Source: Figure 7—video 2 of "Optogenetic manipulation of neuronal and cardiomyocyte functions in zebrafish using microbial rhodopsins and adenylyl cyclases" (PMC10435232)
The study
The authors express light-sensitive microbial proteins in chosen cells of living zebrafish larvae, illuminate those cells, and record what the animal or its heart does.

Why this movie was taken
It tests OaPAC, a cyanobacterial enzyme that makes cAMP when lit. A 3-day-old larva expresses Flag-tagged OaPAC (with separate TagCFP) in hindbrain reticulospinal V2a neurons, which are involved in locomotion (Tg(vsx2:GAL4FF);Tg(UAS-hsp70l:OaPAC-Flag-P2A-TagCFP, myl7:mCherry)). The larva is embedded in agarose, with the agarose around the tail cut away so the tail is free, after recovery from anaesthesia. The hindbrain receives 470 nm light for 500 ms (0.4 mW/mm²); a blue circle marks when. Single greyscale view from an infrared camera (recorded at 67 fps); brightness does not report expression or cAMP. The printed clock runs from −2.000 to 5.833 s; zero is presumably light onset. No scale bar.

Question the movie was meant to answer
Does lighting these neurons change what the tail does, and if so, when, how strongly and for how long?

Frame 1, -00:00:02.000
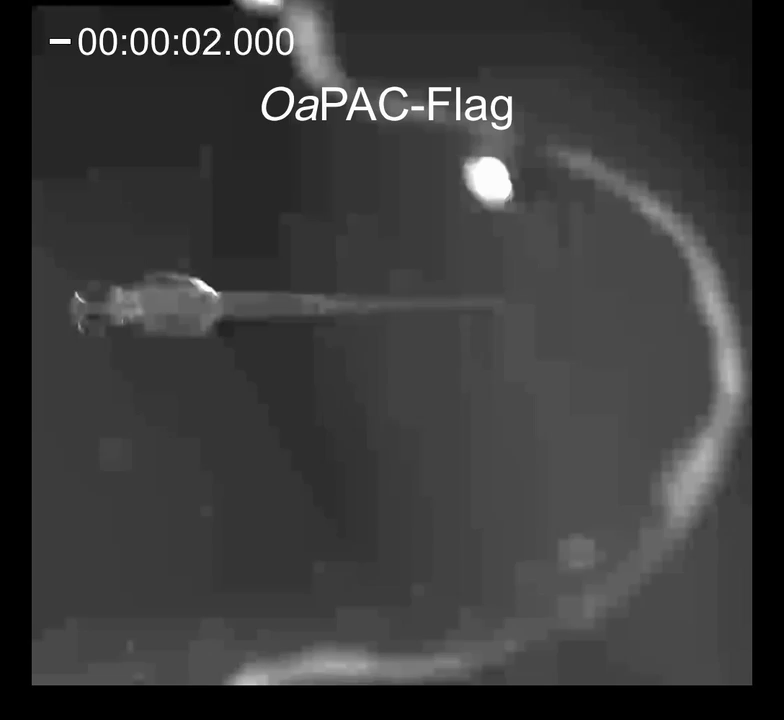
This 3-day-old larva is resting, or between movements: its free tail lies straight behind the agarose-held head and yolk, with no bend along its length, and the stimulus marker is absent. One frame cannot prove stillness, but a straight midline means that left and right trunk muscles are not pulling unequally at this instant.

Swimming in larval zebrafish is known to begin with commands from the brainstem. Hindbrain reticulospinal V2a neurons, which are glutamatergic, send axons down the cord to excite spinal interneurons and motor neurons. Those circuits contract the muscle blocks on alternating sides, sending bends toward the tail tip. The tail is therefore a readout of descending drive, while the neurons themselves are not seen here.

The experiment will test whether cAMP made inside these neurons can start that drive. OaPAC absorbs blue light through a flavin-binding BLUF domain, which activates its cyclase to convert ATP to cAMP. Unlike a channelrhodopsin, it passes no current itself. cAMP must act through downstream targets, perhaps cyclic-nucleotide-sensitive channels or protein kinase A, so any movement might lag the light and outlast it. Spontaneous swimming is the main alternative, making these two seconds before light an important baseline.

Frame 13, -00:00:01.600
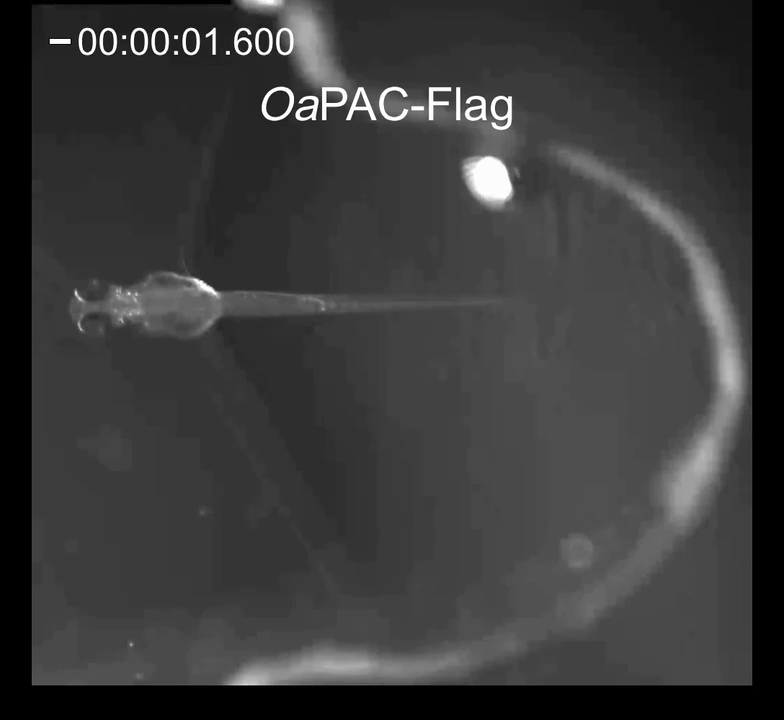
The larva stays at rest: for these 0.4 s its tail lies straight along the body axis, with no bend travelling toward the tip and no stimulus marker. This supports the earlier reading of rest. Single tail beats in larvae this age can last only tens of milliseconds, so one small flick could slip by, but a sustained swimming bout should have shown up as a bend. The crisper outlines of eyes, hindbrain and yolk come from video compression settling, not from any change in tissue.

The spinal swimming circuits are therefore probably receiving too little descending drive to start a bout, although the neurons' own firing is not visible. The quiet also suggests that whatever cAMP the unlit OaPAC makes, which is known to be little for such enzymes in the dark, is not enough to keep this larva swimming. The baseline is still short, so spontaneous bouts cannot yet be excluded.

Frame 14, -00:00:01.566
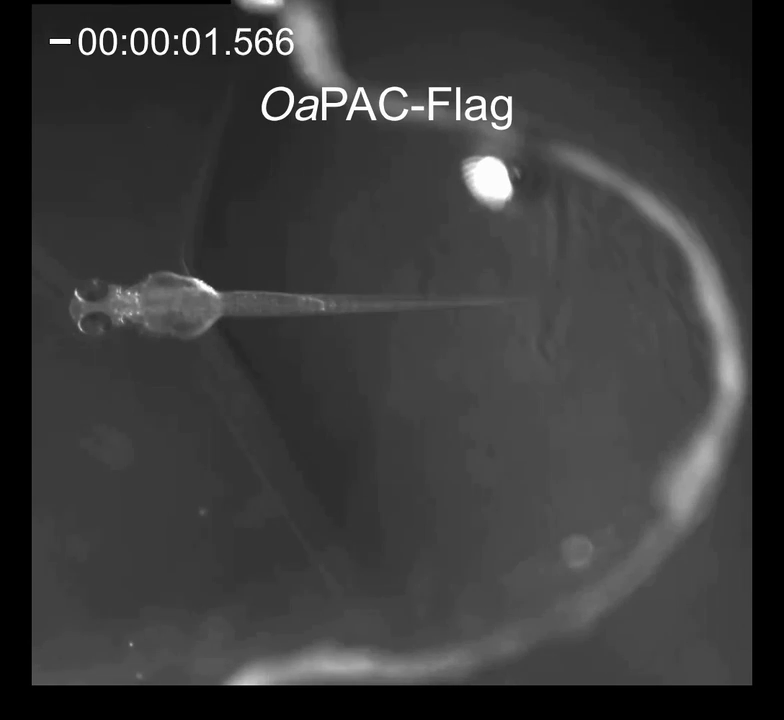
The larva is still at rest: over these 34 ms the tail keeps the same straight line behind the yolk, and the stimulus marker remains absent. The sharper eyes and apparently longer tail tip come from a video-compression refresh, so they are not eye movement or tail extension.

The interval is about as long as one tail-beat cycle in larval zebrafish swimming, which is known to run at tens of beats per second. Two straight postures this close together therefore add only a little evidence against a bout, but they fit the earlier quiet. The left and right muscle blocks are probably both near resting tone, with the spinal circuits not being driven to alternate. With no blue light yet given, this says nothing about lit OaPAC and only extends the baseline.

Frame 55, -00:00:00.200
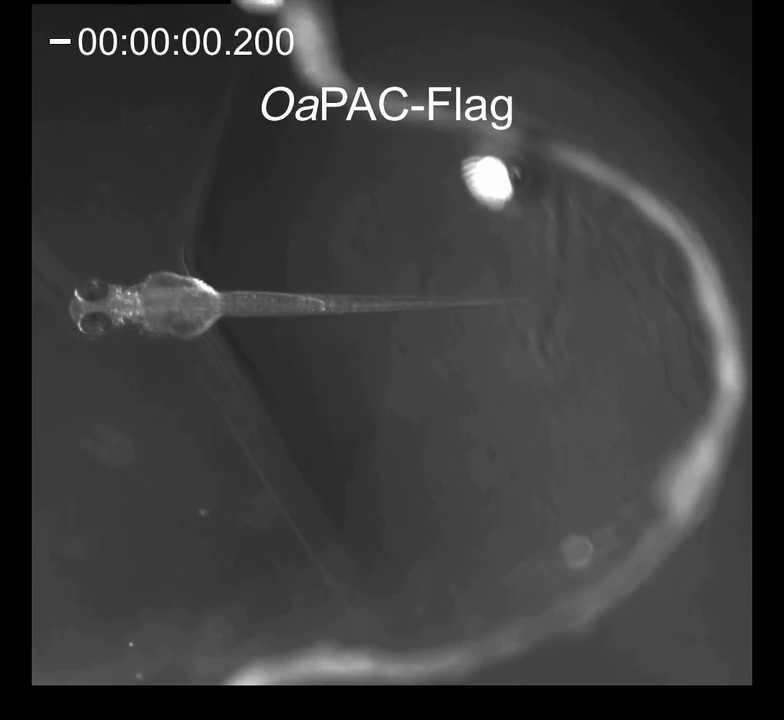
The larva stays at rest through nearly all of its remaining pre-light period: over these 1.4 s the free tail keeps the same straight line behind the yolk, with no lasting bend and no stimulus marker. Left and right muscle blocks are therefore not visibly pulling against each other, and the spinal swimming circuits are probably still without enough descending drive to start a bout. A very brief flick that returned to midline could still be missed.

This strengthens the earlier suggestion that any cAMP made by unlit OaPAC does not keep the tail moving, although it could still shift the neurons' excitability without reaching the threshold for swimming. At 3 days, zebrafish larvae are known to swim only in infrequent spontaneous bouts, so about 1.8 s of quiet cannot rule out one starting by chance. It does mean that tail movement closely following the light would be a change from rest, not the continuation of a bout already under way.

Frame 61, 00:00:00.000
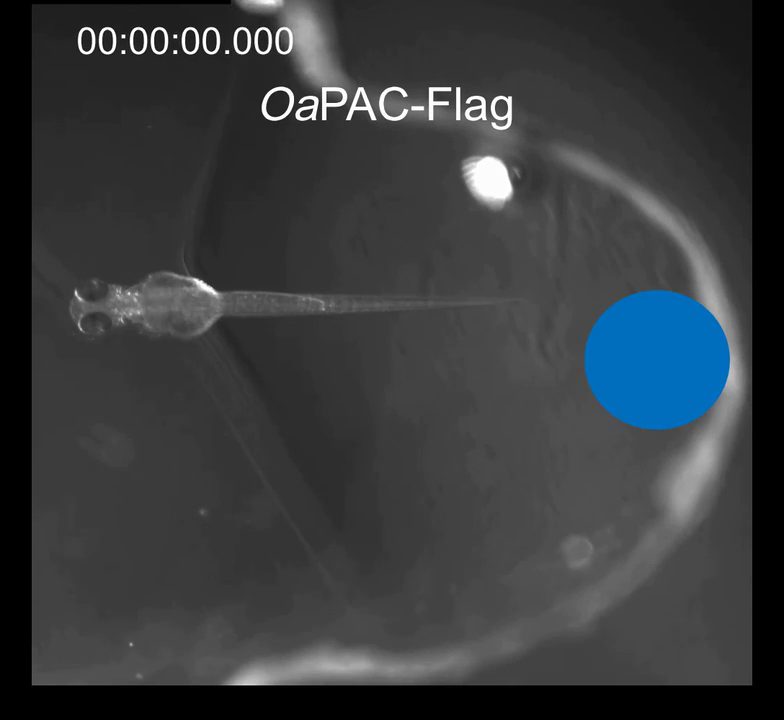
The blue light has just reached the hindbrain, and the larva has not yet responded: its tail keeps the same straight line through the last 200 ms of baseline and into the first frame bearing the stimulus marker. That marker appears at clock zero, confirming zero as light onset, and it shows timing rather than where the light falls.

Inside the V2a neurons, OaPAC is probably just beginning to switch on. In the purified enzyme, the bonds around the flavin rearrange within about a nanosecond of absorbing light, but the change that reaches the cyclase domains and is tied to their activity takes tens of milliseconds (PMC10634658). The cyclase must then turn over ATP for cAMP to build up and act on its targets. A straight tail at this instant is therefore expected and says nothing against OaPAC working. The neurons must still cross firing threshold and recruit the spinal circuits.

Any bend from now on can be timed against the light, though larvae also sense blue light through their eyes and deep-brain photoreceptors, so timing alone would not prove OaPAC is the cause.

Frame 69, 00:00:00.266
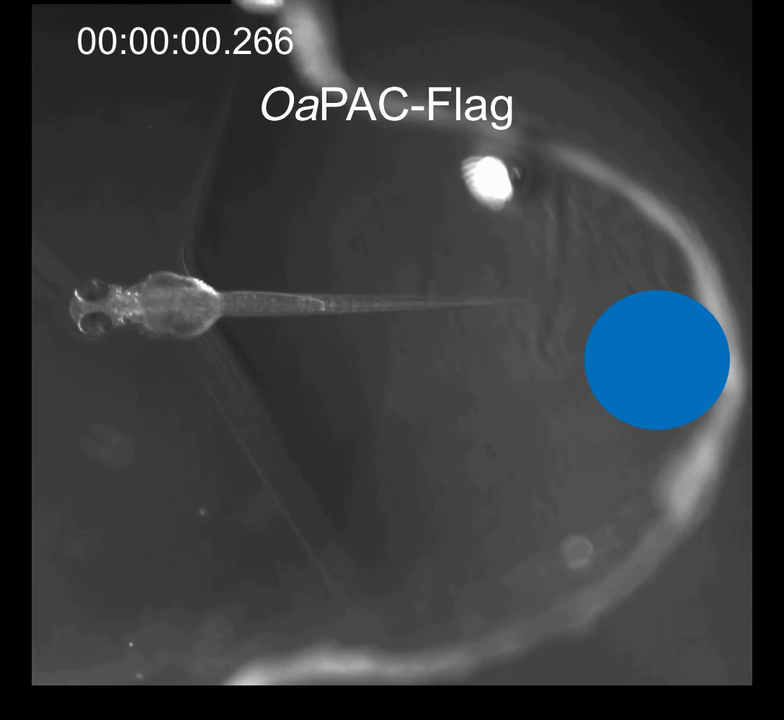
The larva has still not responded about halfway through the 500 ms light pulse: its tail keeps the same straight line at every sampled moment from light onset to 266 ms, with no bend at the trunk or the tip. The spinal circuits are therefore probably not yet receiving enough descending drive to start swimming, although a flick lasting only a few tens of milliseconds could slip between samples.

The delay carries information. In other zebrafish work, channelrhodopsins that depolarise hindbrain V2a neurons directly evoke tail movements within tens to a few hundred milliseconds. An enzyme should be slower, and lit OaPAC is probably still raising cAMP towards the level at which its targets bring the neurons to threshold. The quiet equally fits a cAMP rise that never reaches threshold. It also argues against a fast startle, which typically begins within tens of milliseconds of a stimulus, but not against slower responses through the animal's own photoreceptors.

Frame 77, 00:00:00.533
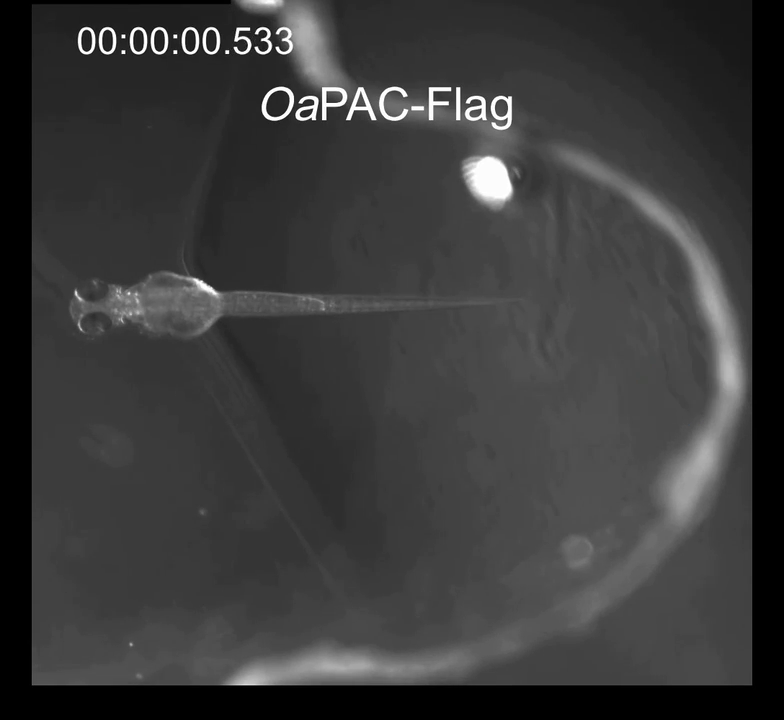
The larva has sat through the whole light pulse without a visible response: its tail stays straight from trunk to tip at each sampled moment, while the stimulus marker is still present at 500 ms and gone by 533 ms. If OaPAC does drive this tail, the latency exceeds the pulse, so light has not acted here like a fast depolarising current. A very brief flick between samples remains possible.

Light-off need not stop the enzyme. In other work, the lit state of BLUF cyclases decays over seconds, so OaPAC is probably still making cAMP, whose level depends on synthesis against breakdown by phosphodiesterases. The V2a neurons may be approaching threshold, or cAMP may be too low to matter; a still tail cannot separate these. Any swimming from now would fit such a delayed signal, but light-off is itself a sensory cue, which adds another alternative to spontaneous swimming.

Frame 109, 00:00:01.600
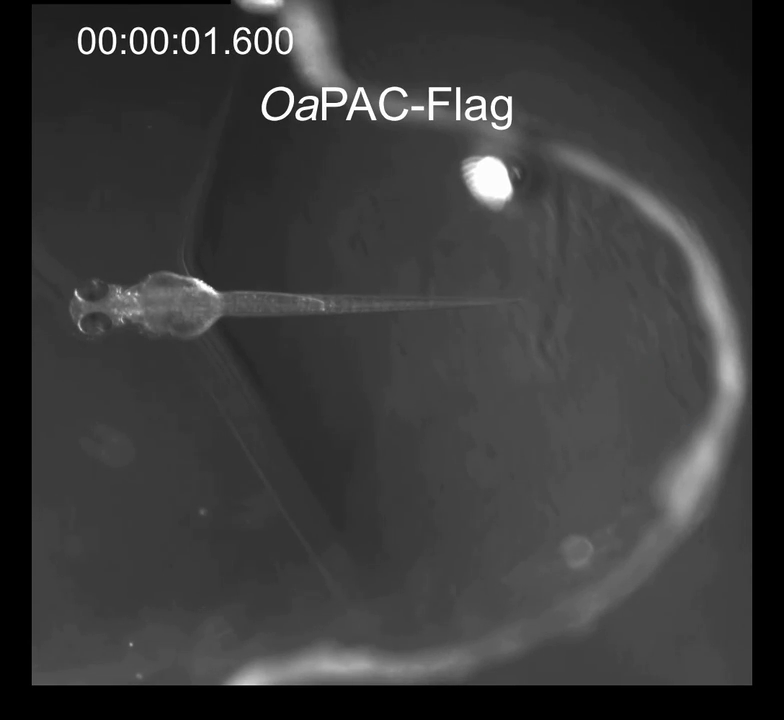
The larva remains at rest for more than a second after light-off: its tail lies straight from trunk to tip at every sampled moment up to 1.6 s, so left and right muscle blocks show no alternating contraction. No sustained bout is visible, although a brief flick could fall between samples.

This weakens one alternative raised earlier, a reaction to light-off itself. In older larvae, turns triggered by sudden darkness usually begin within about half a second, and none is seen here, though that behaviour may be immature at 3 days.

If OaPAC is going to move this tail, the latency now exceeds 1.6 s from light onset. That would suit a slow route in which cAMP accumulates and acts through channels or kinases before V2a neurons fire enough to recruit the cord. It fits equally well with phosphodiesterases keeping cAMP too low, or with V2a excitability rising without reaching the threshold for swimming.

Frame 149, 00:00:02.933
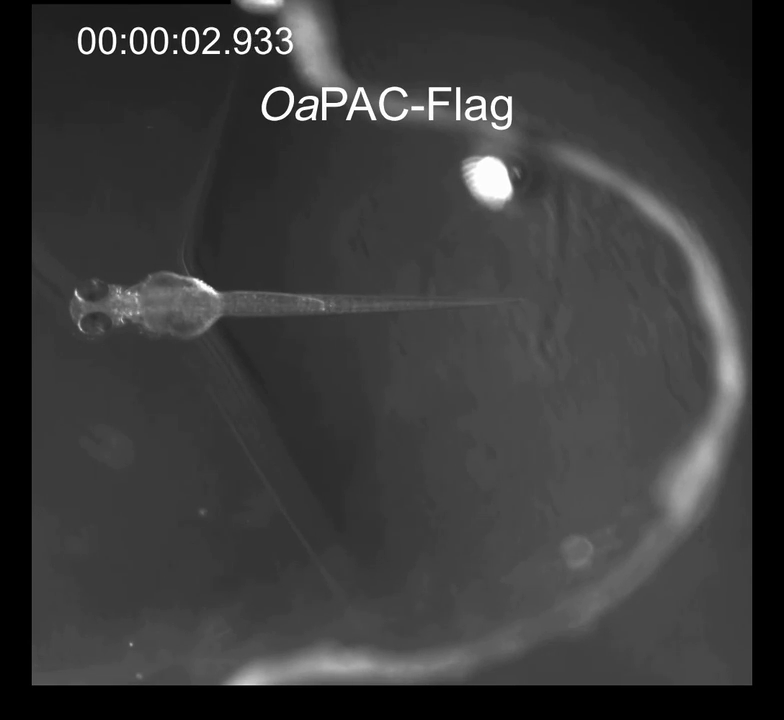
The larva remains at rest to 2.933 s, about 2.4 s after light-off: its tail keeps the same straight line throughout, with no bend on either side. The trunk muscles show no left-right alternation, and no bout, even a short one, has occurred; only a flick that came and went between two frames 33 ms apart could have been missed.

The quiet after light onset is now longer than the two-second baseline, so lit OaPAC has not yet visibly changed behaviour. The lit state of purified OaPAC relaxes with a time constant of a few seconds (3.6 s in PMC10448171), so some OaPAC is probably still active, but its cAMP output should be falling. Whether cAMP itself is still rising depends on how fast phosphodiesterases remove it. A late response remains possible if downstream channels or kinases act slowly, but continued stillness gives more weight to a signal too weak to bring the V2a neurons, or the cord they drive, to swimming threshold.

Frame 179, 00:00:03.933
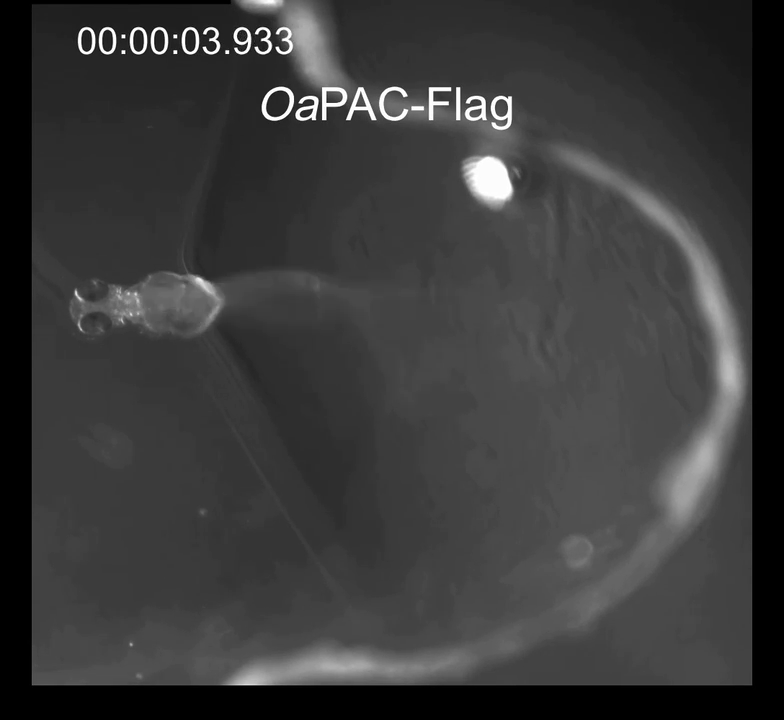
The larva has begun a fast, strong tail movement, its first visible departure from rest: the tail is still straight and motionless at 3.900 s, but by 3.933 s the trunk arches just behind the yolk and the rest of the tail is smeared by its own speed, with the distal part faintly swept toward the other side. Bending this far forward suggests that trunk muscle is strongly recruited, probably because descending drive has at last brought the spinal circuits to threshold. One blurred posture cannot show whether this is a single flick or the start of alternating swimming.

Onset falls between 3.90 and 3.93 s after light onset, 3.4 s after light-off. This weakens my last note's lean towards a signal too weak to trigger movement. It fits cAMP outlasting the light and slowly raising V2a excitability, perhaps through cyclic-nucleotide-sensitive channels or protein kinase A. Delays of 3-4 s are known for another signalling route in these neurons: Gq-coupled rhodopsins lit for 1 s start swimming after about 3.2-4.1 s (PMC10435233). Such a long delay also leaves room for a spontaneous bout or a slow response through the larva's own photoreceptors, which a single trial cannot exclude.

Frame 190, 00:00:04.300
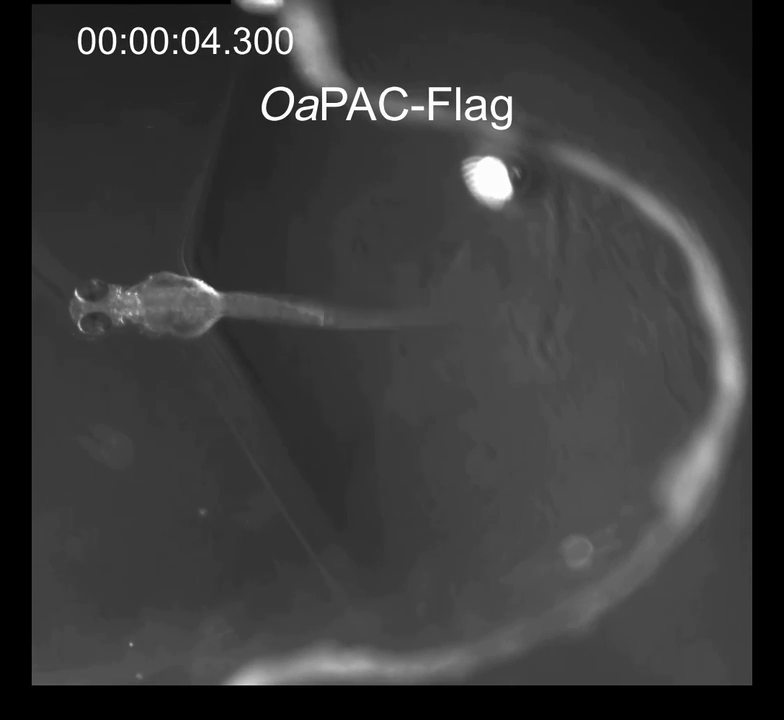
The larva is swimming: the first strong bend has developed into a bout of alternating bends that is still under way at 4.300 s. At 3.967 s the blur behind the yolk already fans out to both sides of the midline, so the trunk had probably begun to swing across it within about 60 ms of rest. By 4.000 s the trunk is tilted nearly 30 degrees to one side from just behind the yolk. It then returns towards the midline while the tip still lags on that side, and by 4.133 s the tip curves the opposite way. This settles the earlier doubt about a single flick.

The tip lagging the trunk fits a head-to-tail wave, which spinal circuits are known to make by delaying motor neuron firing from segment to segment, with crossed inhibition alternating the sides. Similar postures at 4.133, 4.167 and 4.233 s, with blur along the tail, probably sample repeated beats at similar phases, so beat frequency cannot be read. After the large first swing the rostral trunk bends less, perhaps as a turn-like start gives way to forward swimming; in other work, turns differ from forward swims mainly in the first tail beat (PMC3752323).

Movement has lasted at least 0.37 s, probably requiring sustained drive, but OaPAC's role remains unproven.

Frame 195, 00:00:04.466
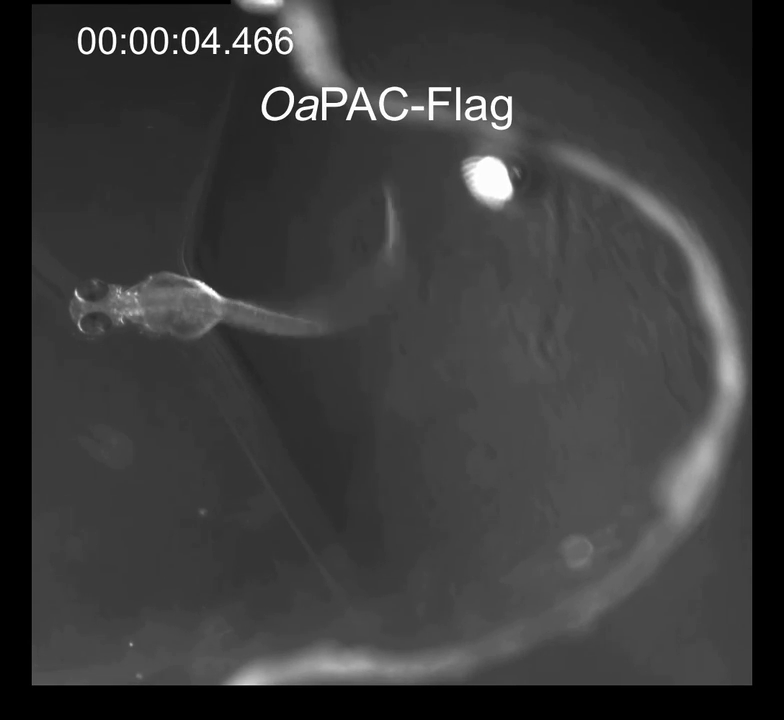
The larva is still swimming, and its tail beats have not faded. From 4.300 to 4.433 s the tail's blurred end bends repeatedly towards one side, with a nearly straight posture at 4.366 s. By 4.466 s it forms a strong S: the trunk behind the yolk slants one way while the tip is swept almost perpendicular to the body on the other. These opposed bends support the travelling wave inferred earlier, with rostral and caudal muscle blocks active on opposite sides. The blurred mid-tail and sharp tip suggest that the tip is near a turning point.

The big late bend weakens my suggestion that a turn-like start was giving way to gentler swimming, although sampling phase may exaggerate the difference. At 0.53 s or more, the bout needs continuing drive, perhaps from V2a neurons made more excitable by cAMP, or from the spinal circuits' own rhythm. Young larvae are known to make long spontaneous swimming bursts, so duration alone does not implicate OaPAC.

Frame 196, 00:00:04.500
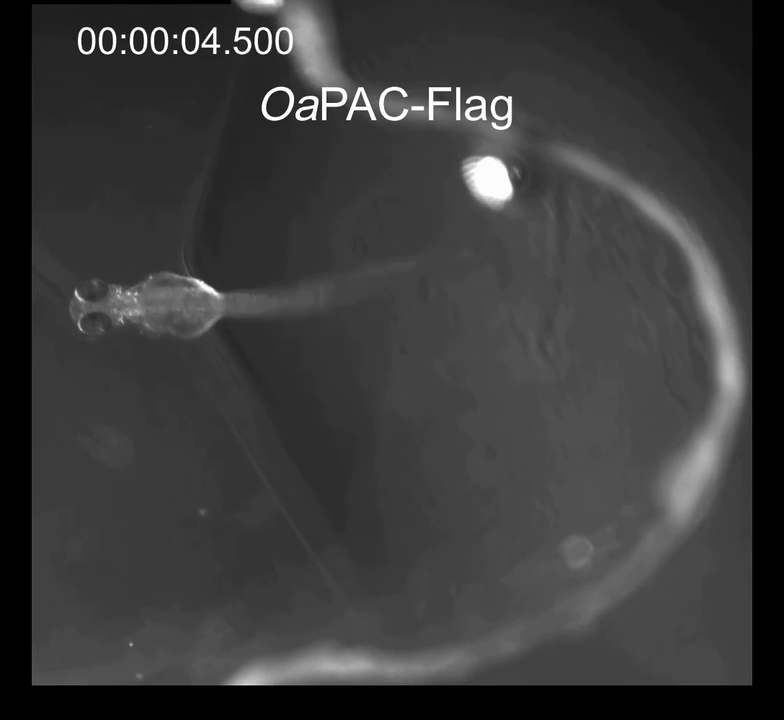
The larva is still swimming, and it has undone the strong S-bend within 34 ms. The trunk behind the yolk has swung from its slant back to about the midline, while the tip, almost perpendicular to the body at 4.466 s, now trails only slightly towards its former side. Blur along the free tail, even close to the yolk, shows that this nearly straight posture is a moving phase of the beat and not rest.

So fast a return suggests that the muscle blocks on the opposite side are now contracting, with elastic recoil and water drag also shaping the motion. In other work, crossed inhibitory interneurons in the cord produce this switching of sides. The interval is about one beat long, so part of a cycle may be hidden, and a nearly straight tail could also mark the bout starting to wane.

Movement has now lasted at least 0.57 s, so drive to the cord has probably not ended, but its source remains unresolved.

